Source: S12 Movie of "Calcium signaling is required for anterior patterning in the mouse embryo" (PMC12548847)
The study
The authors film calcium reporter mouse embryos from E0.5 to E5.5, and test what calcium signalling does in migration of the distal visceral endoderm at E5.5.

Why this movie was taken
Earlier E5.5 films were single optical sections, which miss signal outside the plane, so whole volumes were filmed. A live, dissected E5.5 embryo (GCaMP6f crossed with mT/mG), held in a hollow agarose cylinder in culture medium, was imaged on a Zeiss Z.1 light-sheet microscope. No drug treatment is stated. Each frame is a maximum intensity projection (MIP) of a z-stack. Left: GCaMP6f (cytosolic calcium, brighter when calcium rises; apparently blue-purple for low to orange-yellow for high) with membrane-tdTomato (cell membranes, white/grey). Right: GCaMP6f alone. At this stage the embryo consists of epiblast and extraembryonic ectoderm, both covered by visceral endoderm; these are not labelled in the frames. One volume every 10 s; printed clock 0 to 390 s. Scale bar 25 µm.

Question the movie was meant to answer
Does the calcium signal change over time across the embryo volume, and if so, where and in what spatial pattern?

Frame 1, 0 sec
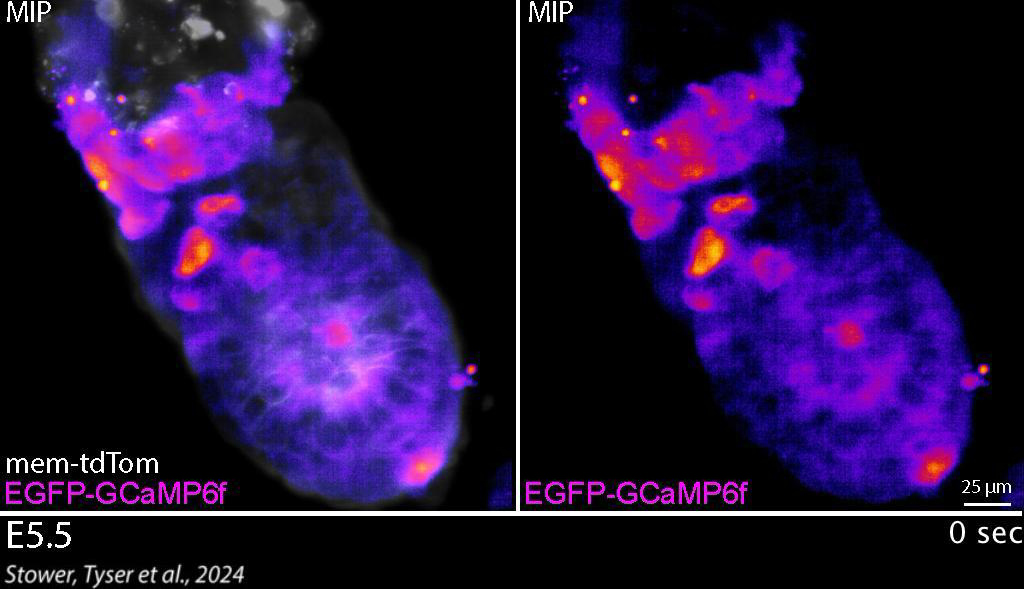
The E5.5 mouse embryo is an egg cylinder: a cup of epiblast at the distal end, extraembryonic ectoderm above it, and a single-layered visceral endoderm wrapped around both. At about this stage, distal visceral endoderm cells migrate from the tip toward the future anterior side, which sets the head-tail axis. Calcium could help coordinate such cells: in many tissues, release from the endoplasmic reticulum through IP3 receptors gives brief cytosolic spikes that act on actomyosin and adhesion, and gap junctions can spread them to neighbours. GCaMP6f reports these rises, and filming whole volumes tests whether they occur, where, and whether they stay in single cells or travel.

At this moment most of the embryonic half has low, fairly even GCaMP6f signal. Epiblast membranes converge on a central point, as expected of a polarised epithelium with its apices facing the forming cavity; a small bright spot close to that point may be crowded apical ends rather than an active cell. Other cells stand out more clearly: one at the margin near the distal tip, probably visceral endoderm, and a cluster along one flank that could be visceral endoderm or extraembryonic ectoderm, because the projection hides depth. The proximal end is broadly bright, perhaps from ectoplacental tissue or from cells stressed by dissection. One time point cannot separate transient spikes from sustained high calcium or stronger reporter expression.

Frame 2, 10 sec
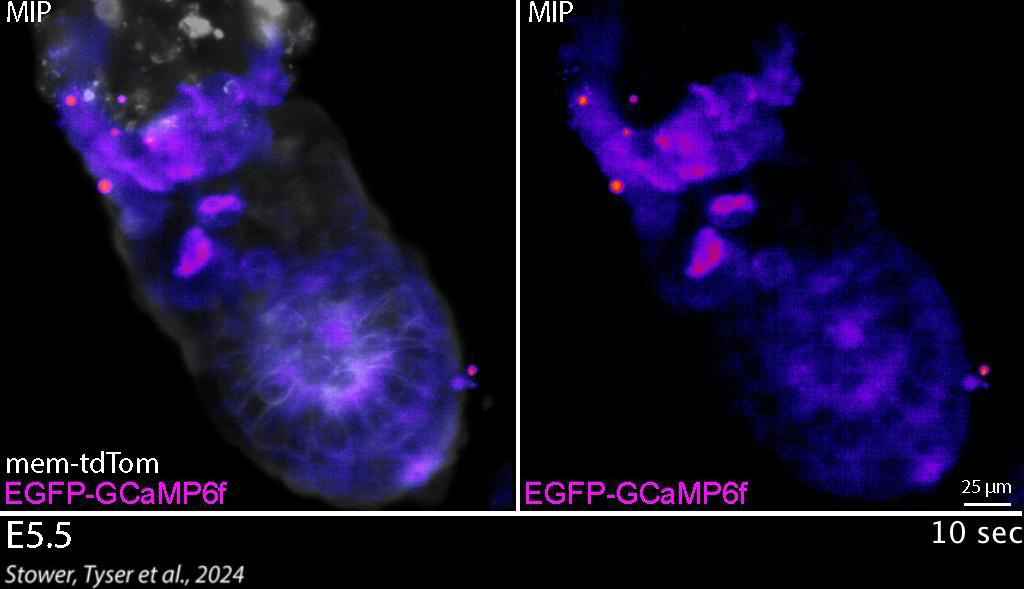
Cytosolic calcium has probably fallen in several separate cells within 10 s. The cell at the margin near the distal tip drops from among the brightest to little above its neighbours, and the small cell at the distal end of the flank cluster is almost lost from view. Brief spikes would end this way once release stops and SERCA and plasma-membrane pumps clear the cytosol. The largest flank cell falls somewhat more than the tissue around it but still stands out. The bright cell just below the proximal tissue dims only about as much as everything else, so its own calcium need not have changed.

GCaMP6f also roughly halves across the epiblast and proximal tissue, and debris clinging outside the embryo dims too, while membrane-tdTomato loses only about 3%. Altered excitation or reversible darkening of the reporter after the first volume therefore explains the general drop better than an embryo-wide calcium fall. The uneven losses beyond it favour cell-specific decline, but no signal visibly travels between neighbours.

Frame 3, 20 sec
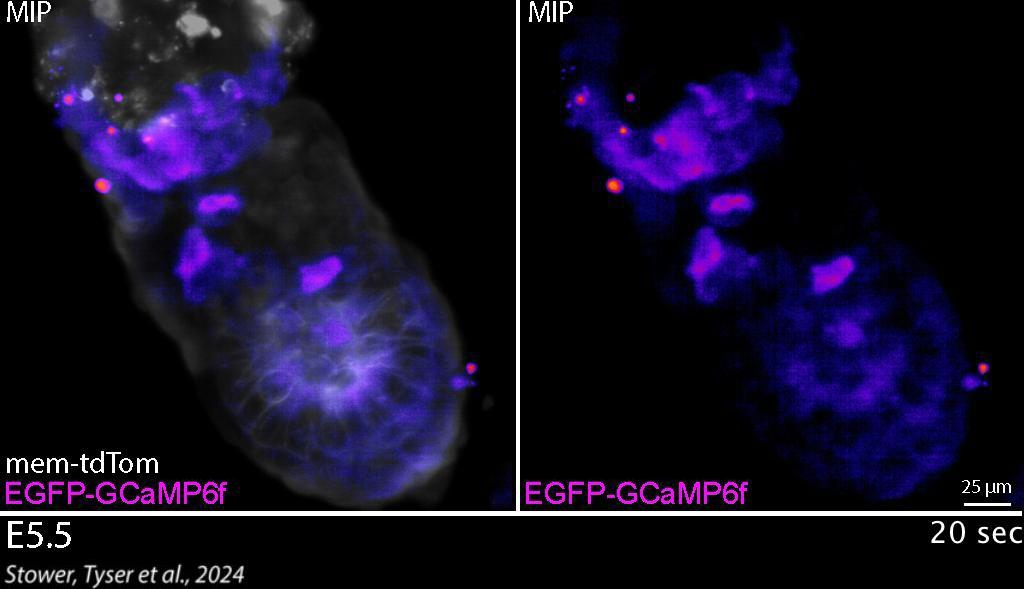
One cell near the proximal edge of the epiblast has fired a calcium transient: its GCaMP6f signal climbs from a faint patch to one of the brightest in the embryonic half within 10 s, filling a compact, cell-sized, elongated area. The surrounding epiblast keeps dimming, so neither bleaching nor altered excitation can explain this rise. A burst of release from the endoplasmic reticulum, probably through IP3 receptors, could act this fast, although calcium entry is also possible. The cell is probably visceral endoderm, but the projection leaves its layer uncertain.

The cell at the distal margin has now faded into its surroundings, which supports a spike that cleared over about 20 s. The larger flank cell also weakens, while a dim extension appears at its distal end, perhaps a neighbour starting to respond. Dim tissue separates the newly active cell from the flank cluster, and no front links them, which favours independent firing, although 10 s sampling could miss a fast wave.

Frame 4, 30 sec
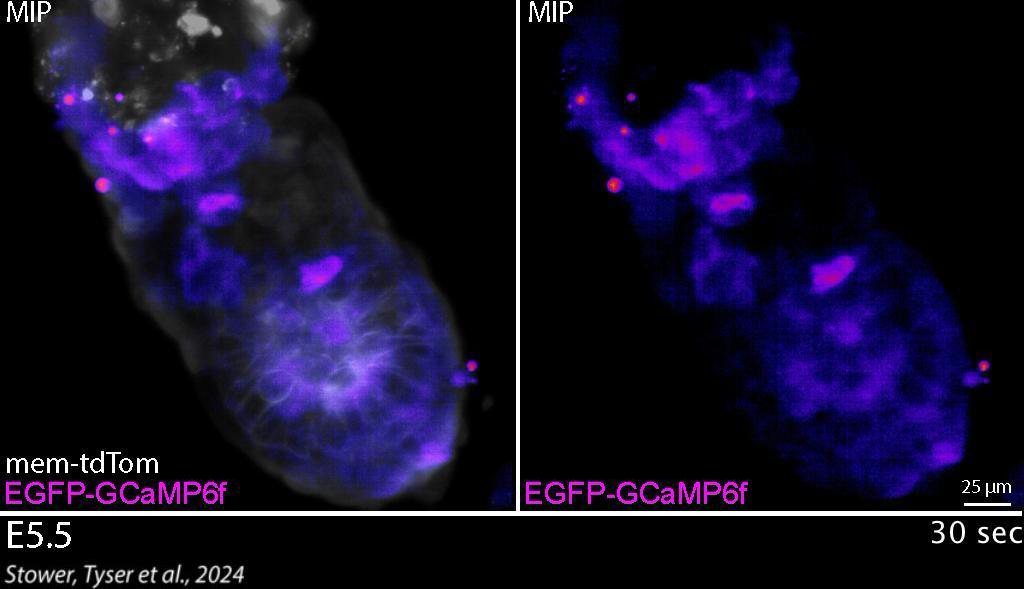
Individual cells are rising and falling out of step, as expected of asynchronous calcium transients. The larger flank cell loses most of its GCaMP6f signal within 10 s, so its earlier brightness was mostly high calcium rather than strong reporter expression. Its calcium is probably being pumped back into the endoplasmic reticulum and out of the cell. Meanwhile a patch at the margin near the distal tip brightens about 13 µm proximal to the cell that was bright at 0 s, so a neighbour, probably in the visceral endoderm, is likelier than the same cell firing again.

The cell at the proximal edge of the epiblast stays bright, so its transient outlasts one sampling interval. The smaller flank cell beside the proximal tissue also persists.

A dim, angular area remains beside the fading flank cell, but no neighbour there flares, which weakens my suggestion that one was starting to respond. The epiblast and proximal tissue brighten slightly by the same amount, as a change in the reporter channel would produce, so this says little about calcium.

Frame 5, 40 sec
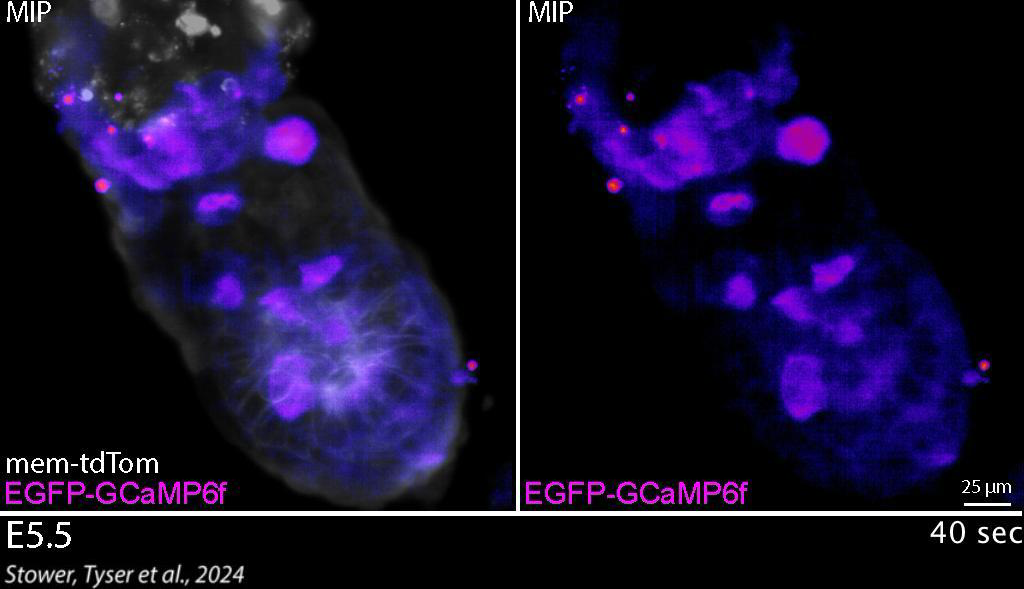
Four or so separate cells, in both embryonic and extraembryonic regions, have raised their calcium within one 10 s interval. A broad, rounded cell beside the proximal tissue goes from near-invisible GCaMP6f signal to among the brightest in the embryo. A large oval cell over the epiblast, a wedge-shaped cell and a compact flank cell also light up. The oval cell is much broader than the narrow epiblast cells and its outline cuts across their radial membranes, so it is probably flat visceral endoderm seen face-on.

The wedge-shaped cell lies close to the proximal-edge cell, now starting to dim, so calcium or IP3 might have passed through gap junctions. The other responders are tens of micrometres apart with dim tissue between, which favours independent firing, though a shared extracellular signal remains possible.

The compact cell fires within the dim angular area as the rest of it fades, partly reviving my suggestion that a neighbour there was about to respond. The distal-margin patch has fallen again, consistent with another brief transient.

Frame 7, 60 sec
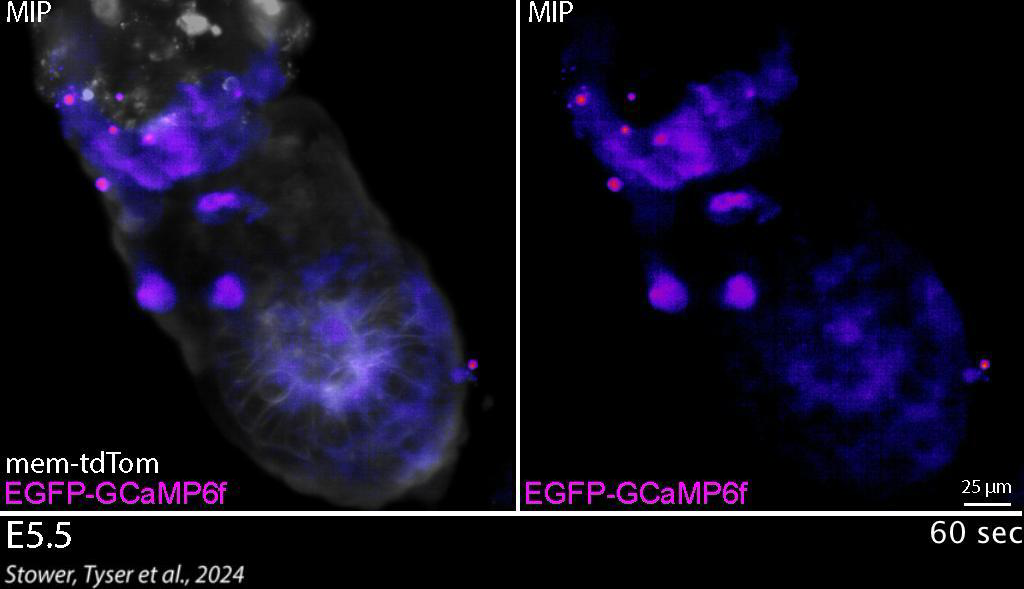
Cells are clearing calcium at very different rates. The rounded cell beside the proximal tissue, the oval cell over the epiblast and the wedge-shaped cell, all bright at 40 s, return to near background by 50 s, so their transients lasted under 20 s. The proximal-edge cell, bright since 20 s, fades in two steps and is only just above background at 60 s. GCaMP6f itself responds within about a second, so the difference probably lies in how long release or entry continues against pumping.

The compact flank cell brightens further by 50 s and stays high. At 60 s a new cell fires nearer the embryo's margin, probably in the visceral endoderm. Its centre lies about 40 µm from the compact cell, with some 15 to 20 µm of dim tissue between them, which favours independent firing over direct spread.

The wedge-shaped cell's loss lights no further neighbour, so nothing supports onward gap-junction relay there. The persistently bright cell below the proximal tissue gains a faint curved extension, perhaps a neighbour beginning to respond.

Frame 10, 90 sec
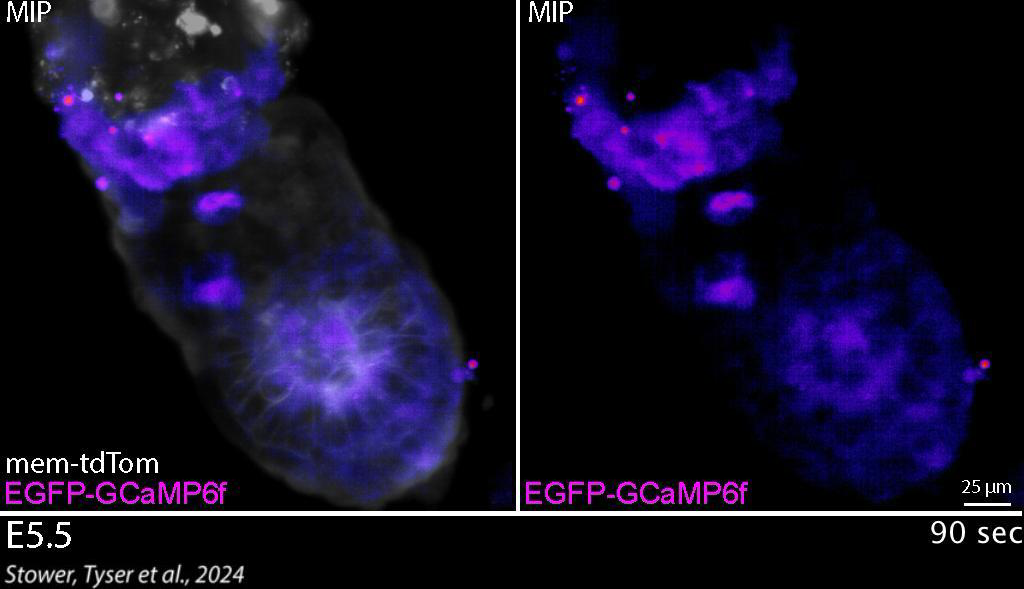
Calcium may be spreading locally beside the compact flank cell. By 80 s GCaMP6f rises over the dim angular area next to it and fills a wider patch, about 30 µm long, still present at 90 s with its peak shifted toward the margin as the compact cell itself dims. IP3 or calcium could be passing through gap junctions, but separate firing of overlapping cells at different depths would look the same.

Elsewhere, transients stay brief and scattered. The marginal cell bright at 60 s is cleared by 70 s. At 70 s two sites light weakly over the extraembryonic region and are gone by 80 s: a cell about 27 µm long, and a thin curved band along the opposite proximal margin, as visceral endoderm seen edge-on might appear. The cell lies just beyond the curved extension, which had brightened first, so a short relay is possible; it could be visceral endoderm or extraembryonic ectoderm. The extension also fades, while the persistent cell stays bright.

At 80 s a spot about 16 µm wide brightens over the proximal epiblast, then falls by about half at 90 s. Epiblast and proximal tissue step up together at 90 s by a similar small amount, which suggests an optical change rather than calcium.

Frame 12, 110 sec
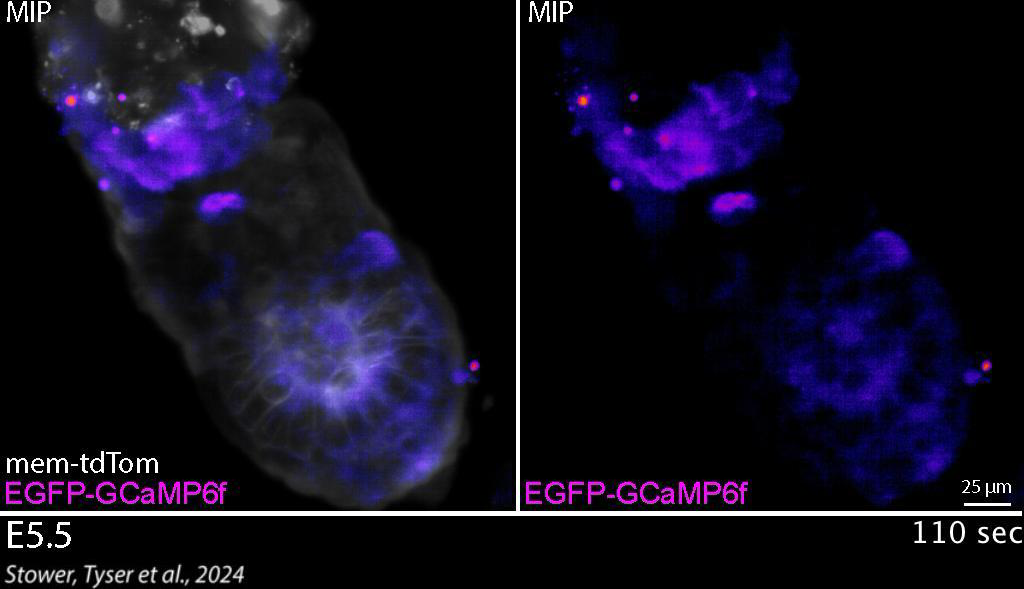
Two widely separated cells have fired and largely cleared calcium within about 20 s. At 100 s a cell at the proximal edge of the embryonic region, across from the flank cluster, jumps from background to the brightest area in the embryonic half, and a patch at the margin near the distal tip rises with it. By 110 s the distal patch is near its earlier level and the proximal one only faintly visible, so release probably stopped quickly and pumping took over. About 90 µm of tissue with no matching rise separates them, favouring coincidence, or a shared signal, over direct spread.

The broad, tapering area, some 35 µm long, suits a flat visceral endoderm cell, or two overlapping ones. The distal patch lies within about 3 µm of where signal was bright at 0 s, so one cell may have fired again after about 100 s; the 30 s signal was about 10 µm away, probably in a neighbour. Whether either is distal visceral endoderm is unmarked.

The widened flank signal fades without lighting anything further, so any spread there stayed local. The persistent cell below the proximal tissue remains bright, suggesting sustained calcium or high reporter expression.

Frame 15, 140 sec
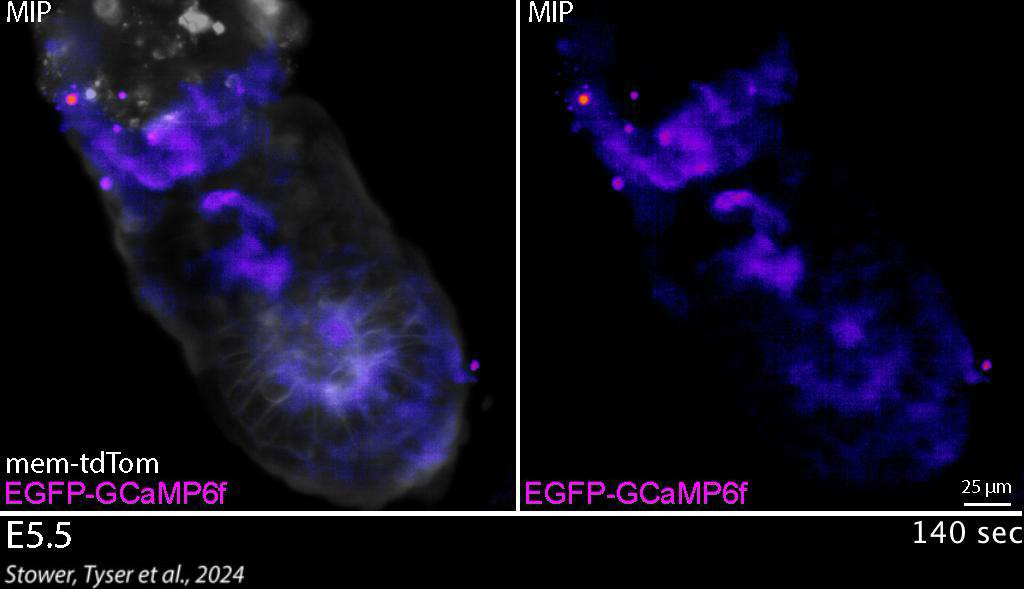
Several neighbouring cells between the persistent cell and the proximal epiblast have probably raised calcium together, the strongest evidence so far for local spread. A faint extension appears beside the persistent cell at 120 s. By 130 s a broad dim area lights below it, and by 140 s this area is far brighter, its peak has shifted toward the epiblast, and a curved arm of signal joins it to the persistent cell. At about 40 µm across, it seems too large and irregular for a single cell. It lies inside the embryo's outline, so extraembryonic ectoderm is as likely as visceral endoderm: in a single-section film of another E5.5 embryo from this study, extraembryonic ectoderm cells inside the visceral endoderm also light as an irregular cluster. Gap-junction passage of IP3 or calcium could recruit cells in sequence, but the area lights before the arm is complete, so the persistent cell need not be the source.

At the distal margin, signal rises nearer the tip at 120 s, then about 29 µm away by 130 s, at the site that lit at 30 s, and weakens by 140 s. The cell that fired at 100 s lies between them, so at least three neighbours, probably visceral endoderm, are active here, and they fire in turn rather than together.

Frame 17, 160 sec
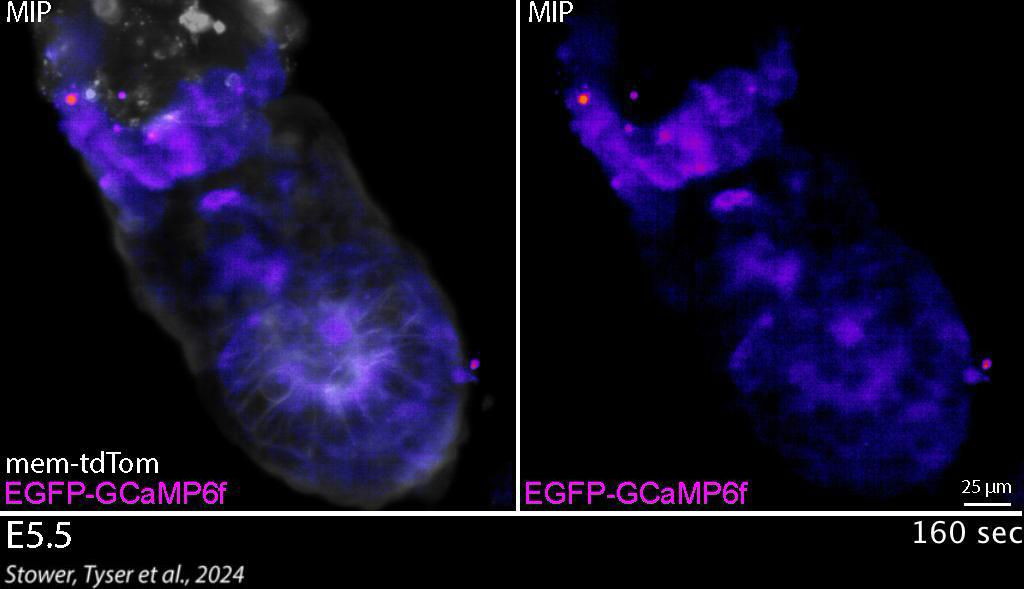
Calcium has probably risen in sequence along one flank of the embryo. A faint marginal patch at 140 s extends distally by 150 s to fill an elongated area about 35 µm long, either one stretched flat visceral endoderm cell or two neighbours; it overlaps the marginal site that fired at 60 s. By 160 s it has almost cleared, while a narrow, angular strip lights about 20 µm beyond it, at the edge of the epiblast. Gap-junction relay of IP3 or calcium could produce this order, but dim tissue separates the sites and no continuous front is seen, so independent firing remains possible.

The curved arm beside the persistent cell fades first, whereas the broad area it joined dims only slowly, so that area does not need continuing input through the arm. No further spread is visible there.

At 160 s GCaMP6f steps up across most of the embryo, by about the same small amount in bright and dim tissue. A real calcium rise would be unlikely to be so even, so an optical change is the better explanation; the strip still exceeds its surroundings. The distal-margin signal has cleared.

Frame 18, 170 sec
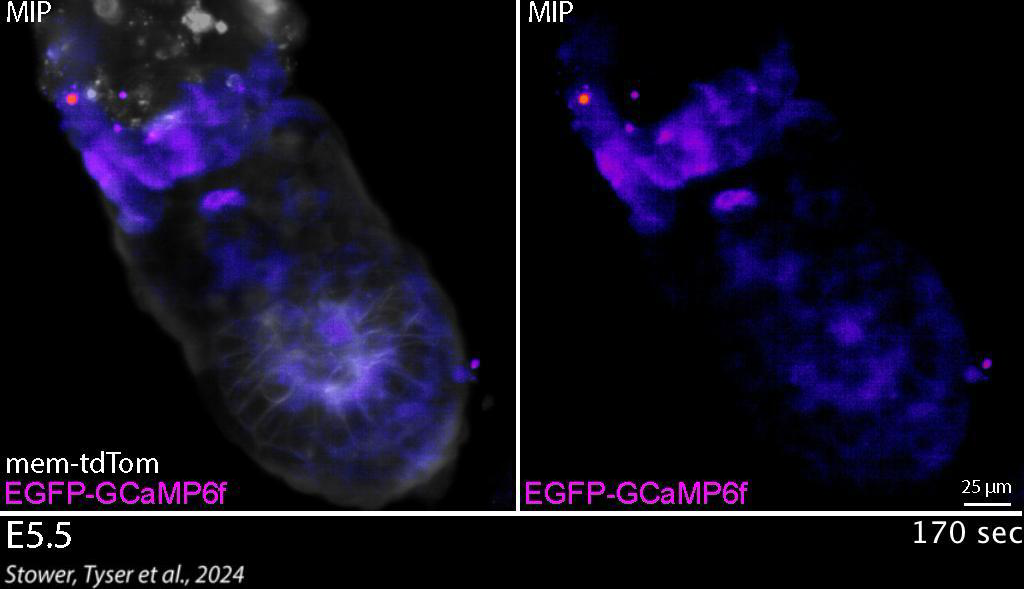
Cells at the proximal end of the extraembryonic region have raised calcium on both flanks. On the flank that carried the last sequence, GCaMP6f brightens along the margin of the proximal tissue and in a rounded lobe just distal to it, about 50 µm in all, so probably more than one cell. On the opposite flank, a thin curved band about 25 µm long lights weakly along the margin, as a visceral endoderm cell seen edge-on might. A band lit at the same place at 70 s, so this cell is probably firing again after about 100 s. Both sites lie next to bright proximal tissue, but no front links them.

The strip beside the epiblast has cleared within 10 s without recruiting anything further distally. With activity now back at the proximal end, a simple proximal-to-distal relay looks less likely.

The broad area near the epiblast is fading too. The even step in signal across the embryo has reversed, as an optical change would; these local rises against that drop are probably real.

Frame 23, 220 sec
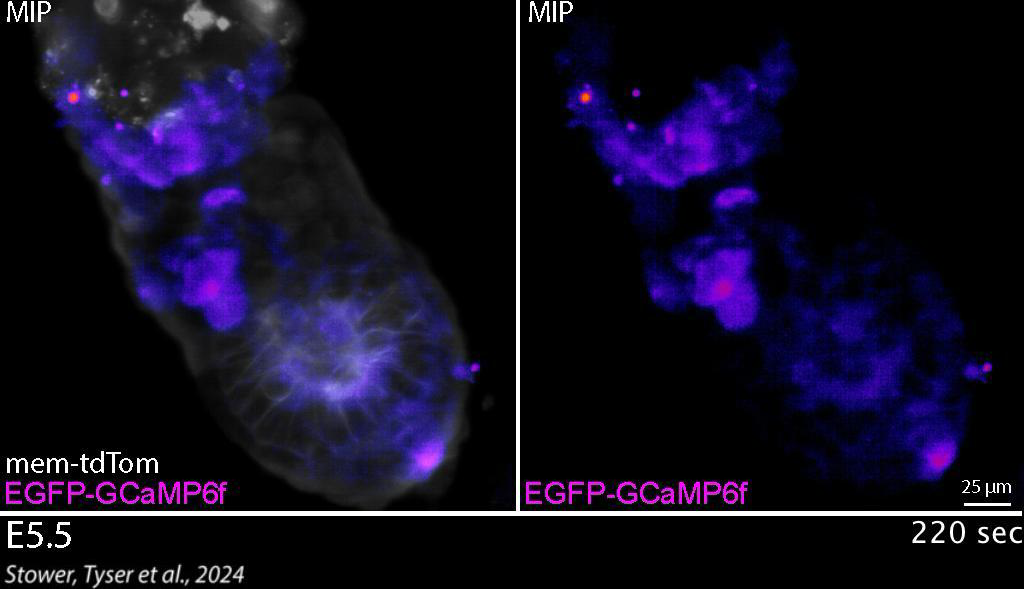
A group of neighbouring cells distal to the persistent cell has raised calcium, about 80 s after the previous burst in this region. Weak signal already remains below the persistent cell at 180 s. By 190 s the persistent cell has a short, distally pointing arm of GCaMP6f signal reaching toward it. As the arm fades at 210 s, a rounded patch brightens below it, and by 220 s this has become a bright, lobed area about 50 µm long, so several cells are probably involved. The arm precedes the large rise, which would suit gap-junction passage of IP3 or calcium, but the area beneath was active before the arm, so the persistent cell need not have started the burst. A separate, weaker patch lights at the margin where a cell fired at 60 s.

A compact area near the distal tip rises faintly at 210 s and strongly at 220 s, within a few micrometres of the site bright at 0 and 100 s, so one cell probably fires about every 100 to 120 s. About 115 µm of tissue with no matching rise separates it from the flank group, favouring independent firing. The proximal rises on both flanks have ended, the rounded lobe lasting to 180 s and clearing by 190 s.

